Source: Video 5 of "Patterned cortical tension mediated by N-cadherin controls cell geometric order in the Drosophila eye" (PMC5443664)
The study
The authors combine genetic mosaics, laser ablation, quantitative microscopy and modelling in the Drosophila pupal retina to ask how adhesion molecules and actomyosin contractility contribute to cell shapes and arrangements. The retina is a repeating lattice of units called ommatidia; each has four cone cells embedded in two primary pigment cells, with other cell types shared between neighbouring units. E-cadherin is present at all cell contacts; of the cone and primary pigment cells, only cone cells express N-cadherin.

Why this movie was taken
It is live imaging of a mosaic retina in which some cells carry the loss-of-function mutation NcadM19 and others do not; a separate movie shows wild type. The single greyscale channel is Ecad::GFP (knock-in), which marks adherens junctions and so outlines cells at the apical level. Mutant cells are not marked in this channel. Spinning-disc microscopy at 25°C, one frame every 10 min; the printed clock is time after puparium formation (h:min:s), from 25:00:00 to 34:00:00. Scale bar 5 µm.

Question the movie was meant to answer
How do the contacts and arrangement of cone cells within ommatidia behave over time when some cells lack N-cadherin?

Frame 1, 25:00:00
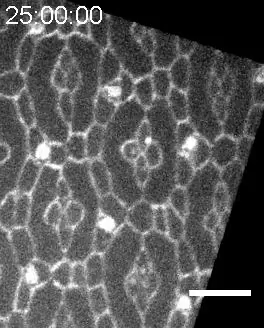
The pupal retina is a lattice epithelium whose cells hold together at apical adherens junctions, outlined here by Ecad::GFP. In each ommatidium, two large, crescent-shaped primary pigment cells wrap a small cone-cell quartet: anterior, posterior, polar and equatorial. Narrow interommatidial cells, shared between neighbouring units, form the surrounding frame, and the very bright spots within it are probably bristle groups.

Cell shape here reflects a balance: adhesion favours longer contacts, while cortical actomyosin shortens them. All these cells have E-cadherin, but only cone cells add N-cadherin, so normally the quartet shares an adhesion that its pigment-cell neighbours lack. In wild-type retinas, an early anterior–posterior contact gives way to a polar–equatorial one. Removing N-cadherin from some cells tests whether that arrangement, and its stability, depends on which cone cells can bind through it.

At 25 h each ommatidium is assembled, with paired primary pigment cells enclosing the cone cells, but the frame is unfinished and in places several small interommatidial cells crowd one side of a unit. The quartets differ. In the central ommatidium and its lower-left neighbour, two rounded lateral cone cells bulge into the pigment cells, flanking slender polar and equatorial cells; in the separate wild-type movie the quartet keeps a smooth, lens-shaped outline at this age. Other groups have faint internal junctions, perhaps because they lie outside the focal plane. The central four-cell contacts are too small to read confidently, and since mutant cells are unmarked, shape alone cannot assign genotype.

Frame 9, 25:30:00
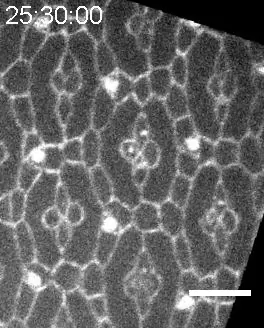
The interommatidial lattice is losing surplus cells. Below the central ommatidium, a narrow cell wedged between two others shrinks at 25:10 and is gone by 25:20, and its neighbours widen and meet along a new junction. A second narrow cell disappears in the same way below the lower-left ommatidium, reduced to a small remnant by 25:20. Such losses are known at this stage: rearrangement and apoptosis pare the lattice to one cell per side and vertex by about 30 h (PMC2895643). Ecad::GFP shows only the apical closure, so apoptosis is inferred, but the neighbours clearly seal the space without a gap.

The cone cells change much less. The central and lower-left quartets keep their rounded lateral cells. In the upper-left quartet the internal junctions are now in focus, and its lateral cells appear to touch, suggesting an anterior–posterior contact. The separate wild-type movie shows such a contact before about 23 h and nearly a four-way meeting by 25:30, so this quartet may be late, but one example does not identify mutants.

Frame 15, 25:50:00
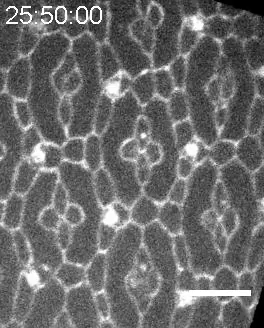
The cone quartets are holding their arrangement, with no completed neighbour exchange in these 20 minutes. In the central ommatidium, the rounded lateral cells still bulge into the pigment cells, while all four cone cells converge on a very short central contact. The lower-left quartet is similar, and the lower-right one, now sharper, also converges almost to a point. Near a four-way meeting, a slight imbalance between adhesion and junctional tension could favour either contact. Persistent rounding probably means that contraction outweighs adhesion at some cone-cell borders, as N-cadherin loss might cause, but genotype remains unmarked.

The upper-left quartet weakens my earlier reading of an anterior–posterior contact: one lateral cell's border with the polar cell is indistinct at 25:50, perhaps through focus rather than junction loss.

No lattice cell clearly disappears. Some, such as the one beneath the bristle group beside the central ommatidium, look smaller, but junctions fluctuate enough that this need not be the start of elimination.

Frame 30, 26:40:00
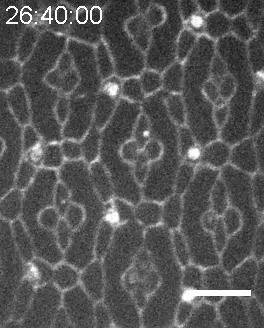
The lattice prunes quickly: four interommatidial cells lose their apical surface within about 40 minutes, most of them beside a bristle group. Beside the central ommatidium, the second cell below the bristle group tapers to a wedge and is gone by 26:10, and the cell above elongates into its place. On the far side of the same bristle group, another cell shrinks to a wedge at 26:20 and is gone by 26:40. A cell against the bristle group above the central ommatidium disappears by 26:20, and a small one below the lower-right ommatidium by 26:30. Neighbours meet across each space, so this is probably apoptotic pruning again.

In the central quartet, the lateral cells stay rounded while the central junction fluctuates, nearly four-way at 26:20 and showing a short, possible polar–equatorial contact at 26:40. This looks like junctional tension and adhesion near balance. The upper-left quartet's borders reappear with its lateral cells touching, so the earlier loss was probably focal and an anterior–posterior contact is again likely; the upper-right quartet looks similar. The upper-left equatorial cell, though, now meets the others across a narrower, blurred border.

A faint Ecad::GFP line also crosses the pigment cell beside the upper-left quartet. It may be an extra cell border, but needs later confirmation.

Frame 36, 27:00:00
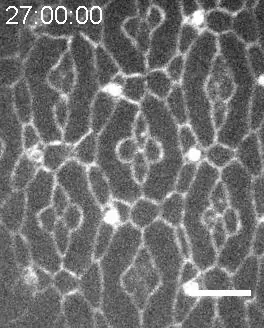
The upper-left quartet is losing a contact: the border between its presumed equatorial cone cell and the other three, broad at 25:00, has collapsed to a single bright Ecad::GFP spot by 27:00. The two primary pigment cells now nearly meet on either side of it. Adhesion along that border is probably too weak to resist tension, though genotype is unmarked.

The lattice removes another surplus cell between the upper-left and lower-left ommatidia. The small cell in the middle of a row of three contracts by 26:50 and its outline is gone by 27:00, when the two cells beside it have widened and met. This is probably apoptotic pruning again. Above the central ommatidium, another lattice cell shrinks away from the central pigment cell, bringing the cells beside and below it together. That looks like neighbour rearrangement, since the shrinking cell is still present.

The other quartets show no clear exchange. The central lateral cells stay rounded around a bright, very short meeting point, so 26:40's possible polar–equatorial contact is still unresolved. The Ecad::GFP punctum in the polar cell dims, perhaps from cadherin turnover or focus. The line I suspected was an extra pigment-cell border is gone by 26:50, so it was probably not a stable junction.

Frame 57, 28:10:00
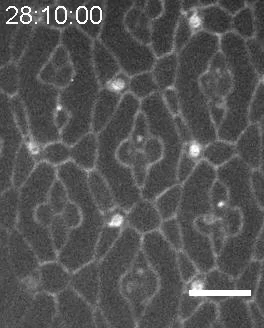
The lattice keeps pruning: four interommatidial cells are lost in 70 minutes. Above the central ommatidium, the middle cell of a row shrinks from about 27:20 and is gone by 27:50. The neighbour I saw narrowing at 27:00 survives and widens, consistent with rearrangement. Small cells beside the bristle groups below the central and lower-left ommatidia also disappear by 28:00, and one above the bristle group between the left-hand ommatidia shrinks away by 27:30. Apoptosis remains inferred.

The upper-left quartet has come apart. Its presumed equatorial cone cell is now an island, joined to the other three only by a line where the two primary pigment cells probably meet, lengthened since 27:50 to between 1 and 2 µm. Pigment–pigment contact has evidently replaced cone–cone contact, as expected if weakened adhesion cannot resist tension, although genotype is unmarked.

The other quartets stay clustered with bulging lateral cells. In the central one, a short Ecad::GFP bar separates the polar and equatorial cells in most frames from 27:20, and the lower-left shows one at 28:00, so both have probably formed a short polar–equatorial contact, the normal direction of change. The field-wide dimming at 28:10 is probably imaging, not cadherin loss.

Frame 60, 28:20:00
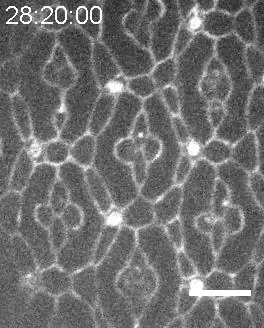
The lattice swaps neighbours here without losing a cell. Below and to the right of the central ommatidium, a small interommatidial cell shared a short junction with the large, rounded lattice cell at 28:10. By 28:20 that junction has closed, and the lattice cell above it appears to touch the lower ommatidium's primary pigment cell through a new, very short contact. This resembles a neighbour exchange, probably driven by junctional actomyosin shortening one contact while E-cadherin holds the neighbours together. The new contact is too short to call stable.

In the upper-left ommatidium, the isolated cone cell remains separated by the presumed pigment–pigment contact, so the detachment was not a one-frame fluctuation. Its apical outline looks smaller, but blur makes shrinkage uncertain. The upper-right equatorial cell still meets its quartet, while the central and lower quartets keep their bulging lateral cells without a clear exchange. Junctional Ecad::GFP is bright again, supporting an imaging cause for the earlier dimming.

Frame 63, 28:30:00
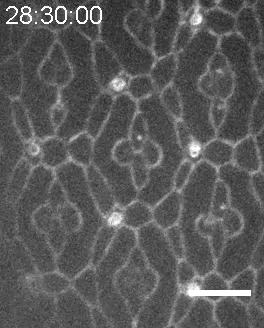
The lattice exchange below and to the right of the central ommatidium is being consolidated. The upper lattice cell's new contact with the lower ommatidium's primary pigment cell has lengthened since 28:20, so its two former neighbours are moving further apart. After one junction collapses, growth of its replacement probably depends on E-cadherin adhesion and local actomyosin tension. This strengthens my tentative exchange reading.

In the central quartet, a short Ecad::GFP bar again separates the polar and equatorial cone cells after blurring at 28:20. Because the same bar was visible in most frames since 27:20, it is probably a lasting polar–equatorial contact rather than a flicker. The lateral cells remain rounded.

The upper-left cone cell remains detached, with pigment–pigment contact still between it and its quartet. Its outline is broader and clearer than at 28:20, so my suggested shrinkage was probably focal blur. The upper-right equatorial cell stays attached. The lower-left quartet's blurred junctions accompany poorer focus there and are not evidence of adhesion loss.

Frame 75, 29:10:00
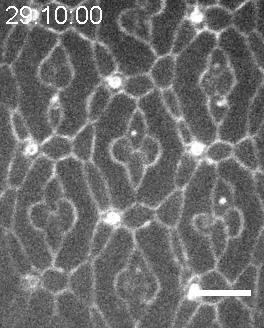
The lower-right quartet is rearranging without falling apart. Its anterior–posterior pair is now asymmetric: one lateral cell stays small, rounded and joined to the group by a narrow region, while the other is pulled into a taller shape. The polar and equatorial cells meet, or nearly meet, between them. Uneven adhesion and cortical tension among the four could do this, perhaps from mixed genotypes, which remain unmarked.

The central quartet keeps its short polar–equatorial contact through these 40 minutes, so it now looks more durable than at 26:40, yet the lateral cells stay rounded. The upper-left cone cell remains detached; its pigment–pigment link varies in length, with strong Ecad::GFP at the cone cell's tip, but it does not rejoin.

Above the lower-right bristle group, a small lattice cell is still visible at 29:00 and collapses to a sliver by 29:10, probably the start of another pruning. Between the upper-left and central ommatidia, two lattice cells retain only a very short shared junction, without a completed exchange.

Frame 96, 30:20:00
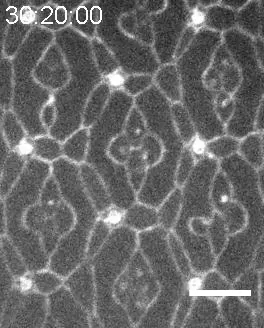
The lattice finishes one pruning and carries out another while the cone quartets diverge. Between the central and upper-right ommatidia, the small cell against the bristle group narrows by 29:20 and has no outline by 29:40; the cell above it elongates to reach the bristle group, keeping the junctional network closed. The sliver above the lower-right bristle group is also gone, supporting the earlier pruning reading, with apoptosis still inferred.

In the lower-right quartet, one lateral cone cell has become a small knob, held mainly by a narrow neck to the equatorial cell. Primary pigment membrane now appears to separate it from the polar cell, while the opposite lateral cell is larger and broadly joined. Cortical tension probably outweighs adhesion at the knob's borders, as unequal N-cadherin could cause, but genotype is unmarked.

The central polar–equatorial contact persists and is clearer, strengthening the case for stability. The upper-left cone cell stays detached, whereas the upper-right equatorial cell remains attached despite a waist.

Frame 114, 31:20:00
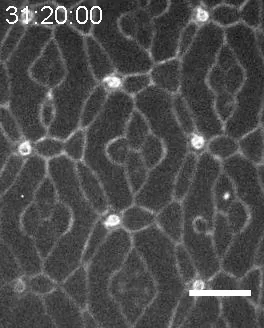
The lower-right lateral cone cell is pinching away from its quartet, nearly enclosed by a single primary pigment cell. Its open neck has largely closed by 30:30, leaving a small ring that persists, and at 31:20 only a short Ecad::GFP bridge near the equatorial cell remains. That bridge could be residual cone–cone adhesion or pigment membrane meeting itself, so full detachment is unproven. Contractile tension probably still outweighs adhesion around this cell, but its genotype is unmarked.

In the lattice, the cell below and to the right of the central ommatidium widens into a triangular corner cell, and its contact with the lower ommatidium's primary pigment cell lengthens. This confirms the exchange begun at 28:20 and suggests it is settling into a tertiary pigment cell position. Its junction with the neighbour beside the bristle group shortens and regrows without an exchange. No lattice cell is clearly lost, so pruning has slowed here.

The central polar–equatorial contact endures, and the upper-left cone cell stays detached.

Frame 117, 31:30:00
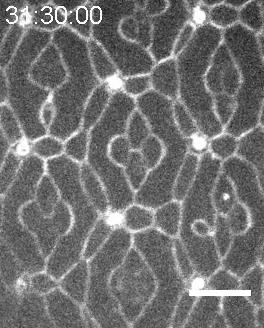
The epithelium mostly holds its arrangement over these ten minutes. No interommatidial cell is clearly lost and no neighbour exchange completes, consistent with pruning having slowed here.

The lower-right lateral cone cell does not pinch off further. Its ring is, if anything, slightly longer toward the quartet, and the Ecad::GFP bridge near the equatorial cell remains. Whether that bridge is cone–cone adhesion or pigment membrane meeting itself is still unresolved. The upper-left cone cell stays detached, and the central quartet keeps its polar–equatorial contact beneath persistently rounded lateral cells.

In the upper-right quartet, a faint vertical junction now separates the lateral cells and reaches the top of the equatorial cell. This suggests that an anterior–posterior contact persists there, unlike in the central quartet, so neighbouring units probably differ in their adhesion–tension balance; genotype remains unmarked. Ecad::GFP and background brighten together across the field, so this is not evidence of cadherin recruitment.

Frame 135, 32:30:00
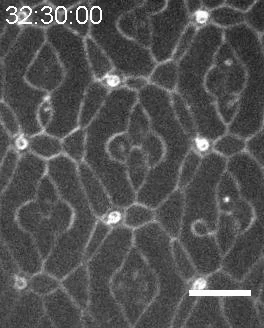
The cone quartets keep their divergent arrangements through this hour. The upper-left cone cell stays detached, though the presumed pigment–pigment link above it shortens and a persistent Ecad::GFP punctum appears inside its tip from 32:00. Puncta that have come and go in the upper-right quartet brighten again at the same time. These may be internalised cadherin, but a small focal shift could also reveal them. The upper-right lateral cells bulge slightly further into the pigment cells, while their equatorial cell remains attached despite the waist. Cone cells normally enlarge apically around this stage (PMC8180261), so growth as well as tension could explain the bulging.

The lower-right knob keeps its bridge, so it is still not clearly detached. The central polar–equatorial contact persists.

In the lattice, the small cell above the central ommatidium, beside its bristle group, flattens and loses apical area, from about 2.4 µm² at 32:10 to 1.6 µm² at 32:30, perhaps approaching elimination. The triangular corner cell extends upward as the cell above it shortens. Its junction with the bristle-side cell contracts nearly to a point at 31:50, then regrows, so reversible tension fluctuations continue without another exchange. The dimming at 32:30 affects the whole field and does not show cadherin loss.

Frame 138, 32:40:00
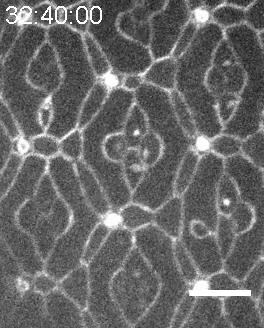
The small lattice cell above the central ommatidium changes from a flat to a compact shape. It shortens sharply and rounds up against its bristle group, keeping an area of about 1.6 µm², while the larger corner cell beside it extends into the space and borders more of the central pigment cell. After the preceding loss of area this favours elimination, probably apoptotic, but the cell is still present, and junctional tension could also shrink it reversibly.

The detached upper-left cone cell is narrower and more spindle-shaped, with strong Ecad::GFP at its tip. Pigment cells may be squeezing it, though a focal change could contribute, and it does not rejoin.

The central polar–equatorial contact persists. Its lateral cells remain rounded, as does the broadly joined lateral cell in the lower-right quartet, so cortical tension at the pigment borders probably still opposes cone–cone adhesion. The lower-right knob keeps its bridge. A bright Ecad::GFP punctum is again visible in the central polar cell, where one was present from 25:00 to about 30:20, and others appear in the equatorial cell. They could be internalised cadherin, but field-wide brightening and possible refocusing prevent a turnover claim.

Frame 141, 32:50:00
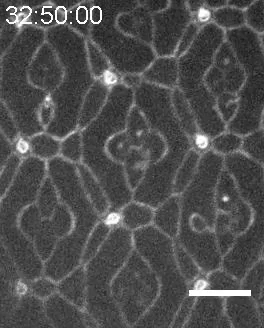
The small lattice cell above the central ommatidium resumes losing apical area. It falls from about 1.6 to 1.3 µm², and its outline against the bristle group is much fainter; the large corner cell still meets its far end. Continued shrinkage strengthens the case for elimination, probably apoptotic, but a dark interior remains inside a closed outline, so the cell has not yet gone.

In the lower-left quartet, internal junctions come into focus and show a short Ecad::GFP bar between the polar and equatorial cells, with rounded lateral cells on either side. A similar bar was visible at 28:00 and at several later times, so this quartet probably has kept a short polar–equatorial contact like the central one.

The detached upper-left cone cell is slightly broader again, so the squeezing I suggested at 32:40 was probably fluctuation or focus. It does not rejoin. The lower-right knob remains linked by its bridge. Blurred cone–cone borders in the central and lower-right quartets accompany the focal change and do not show lost adhesion.

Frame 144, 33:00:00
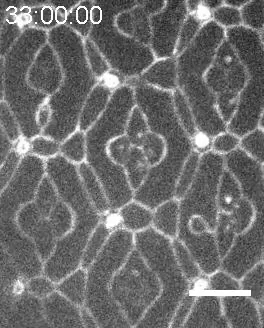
The small lattice cell above the central ommatidium is close to losing its apical surface. The narrow space still visible inside its outline at 32:50 has shrunk to a blurred patch of Ecad::GFP, about 0.9 µm², between the bristle group and the tapering corner cell. The neighbours are probably sealing over an apoptotic cell, although blur prevents me from calling closure complete.

In the lower-right quartet, the broadly joined lateral cell is rounder, with a sharper indentation where it meets the polar cell. Tension along its pigment-cell border probably outweighs adhesion there, though better focus may contribute. The opposite knob keeps its bridge and does not detach further.

The detached upper-left cone cell narrows and shortens again, within its earlier fluctuations, and does not rejoin. The central quartet shows no clear exchange. The lower-left internal junctions converge almost to a point, probably as focus changes, so the length of the polar–equatorial contact I saw at 32:50 is uncertain. Ecad::GFP brightens field-wide, which is not evidence of cadherin recruitment.

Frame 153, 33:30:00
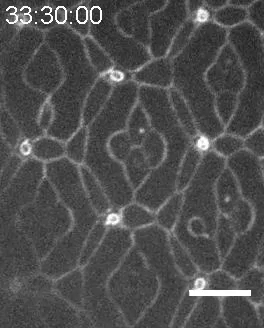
The small lattice cell above the central ommatidium has now been eliminated. Its blurred apical remnant is no longer distinguishable by 33:10, when the junctions between the bristle group and the corner cell also fade. By 33:30 the corner cell's borders have extended back toward the bristle group and a new end junction faces it, closing the space the lost cell held. The faded junctions may have dipped out of focus as the dying cell left, or transiently lost E-cadherin; a similar brief break accompanied the loss above the central ommatidium near 27:40. Apoptosis remains inferred.

The central quartet now clearly shows a polar–equatorial Ecad::GFP bar, so its contact persists and the earlier loss of detail was probably focal. Its lateral cells remain rounded. The upper-right equatorial cell is still broadly attached below its waist. The detached upper-left cell lengthens toward its quartet but does not visibly rejoin. The lower-right knob's bridge no longer clearly reaches its quartet at 33:30, but field-wide dimming prevents calling this complete detachment.

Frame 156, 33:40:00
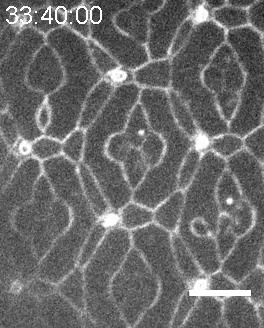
The quartets keep their arrangement over these ten minutes, and no neighbour exchange completes. In the lower-right unit, the Ecad::GFP bridge between the lateral knob and its quartet is visible again, so its loss at 33:30 probably reflected dim signal rather than final detachment. The knob's ring encloses about 1.4 µm², much as it has since 30:40, so the knob is a stable, small apical surface rather than one still shrinking. Whether the bridge is cone–cone or pigment–pigment contact remains unresolved.

The detached upper-left cone cell narrows to a spindle, within its usual range, and stays joined to its quartet only by the presumed pigment–pigment link, so its slight extension at 33:30 did not lead to rejoining. The central lateral cells stay rounded; their internal junctions blur, probably with focus.

Above the central ommatidium, the corner cell's end junction is now sharp. The small space between it and the bristle group was already there at 32:30, between the bristle and the shrinking cell, so it probably belongs to the bristle group and the elimination stands. Ecad::GFP brightens with background, so cadherin recruitment cannot be inferred.

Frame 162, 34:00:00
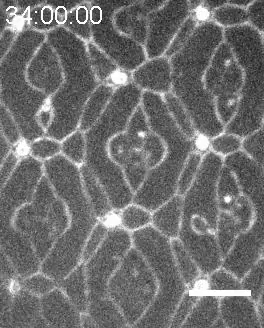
The cone quartets end the movie in different arrangements, while the lattice settles. Above the central ommatidium, the space belonging to the bristle group narrows until the rounder corner cell lies almost directly against it. No further lattice cell is lost.

In the lower-right quartet, the border facing the knob is a straight, nearly continuous Ecad::GFP line, and the knob's ring ends in a bright punctum just short of it. The remaining three cone cells have probably closed ranks, though a thin link could persist. The upper-left cone cell shortens, with strong Ecad::GFP at its tip, but does not rejoin.

The central polar–equatorial bar is clear at 33:50 and then blurs among puncta, so that contact probably persists between rounded lateral cells. This quartet has widened by about half since 25:00, from 3.0 to 4.6 µm, so its cells have grown apically while staying together. Over nine hours, some quartets lost cone–cone contact while E-cadherin remained, consistent with a need for N-cadherin, but unmarked genotypes leave this unproven here.

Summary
The pupal retina holds its cells together through E-cadherin junctions, while cortical actomyosin tends to shorten contacts. N-cadherin normally adds adhesion between cone cells only. From 25:00, interommatidial cells disappeared one by one and their neighbours closed in, probably through apoptotic pruning. About fourteen were lost: two by 25:30, nine between 26:10 and 28:00, two at 29:20–29:40, and a last one by 33:30. One lattice neighbour exchange began at 28:20 and stabilised.

The cone quartets diverged. In the upper-left quartet, the presumed equatorial cell's border with the other three shrank to a spot by 27:00; by 28:10 primary pigment cells apparently met between them, and it never rejoined. In the lower-right quartet, a lateral cell was reduced to a knob between 29:10 and 30:30, then kept a steady area of about 1.4 µm² on a thin bridge. The central quartet stayed together with bulging lateral cells, widened from 3.0 to 4.6 µm, and from about 27:20 had a mostly visible polar–equatorial contact. The upper-right quartet kept an apparent anterior–posterior contact. The bottom quartet kept a smooth, lens-shaped outline throughout.

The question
The movie answers partly. In this mosaic retina, cone-cell contacts were unstable in some ommatidia: one cell separated (25:00, 27:00 and 28:10, still apart at 34:00), and another pinched nearly away (28:10, 30:20, 32:50, 34:00). Others stayed grouped, with bulging cells (central, lower-left) or a smooth outline (bottom). The separate wild-type movie, 21:30–26:10, shows a smooth quartet that loses its anterior–posterior contact without any cell separating, but it ends before the separations here. E-cadherin alone therefore did not always keep quartets together. This fits reduced N-cadherin adhesion failing against cortical tension, and fixed mosaics in which a single mutant cone cell has shortened borders with its siblings (PMC3140965). However, mutant cells are unmarked and tension was not measured. The frames cannot say which cells were mutant, or prove that N-cadherin loss caused separation. Focus also hid many central contacts.

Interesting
First, the detached upper-left cone cell kept an apical outline for nearly six hours, with strong Ecad::GFP at its tip. Persistence is clear; continued adhesion to pigment cells probably anchors it. Three-dimensional imaging with a genotype marker could show whether it still touches its siblings basally, and later staging whether it survives.

Second, about nine of the fourteen lost lattice cells lay beside bristle groups (for example 26:40, 28:00, 29:40 and 33:30). Bristle groups might promote elimination, or simply sit where surplus cells collect; bristles are reported to be nonessential for lattice patterning (PMC2895643), which favours the second. The losses are fairly secure, but the count is small and by eye. Caspase reporters, p35 expression and mapping losses with and without bristles would test this.

Third, a bright Ecad::GFP punctum sits in the central polar cell from 25:00 to about 30:20 and again from 32:40, and another in the lower-right polar cell from about 27:10 to 34:00, with fainter ones elsewhere. A similar spot appears in the wild-type movie with another junction marker, so they need not reflect N-cadherin loss. They could be endosomes or small membrane folds; continuity between frames is assumed. Rab5 or Rab7 co-imaging, z-stacks and photobleaching could distinguish them. Blocking endocytosis disrupts cone-cell exchange (PMC8180261), so cadherin traffic may matter here.

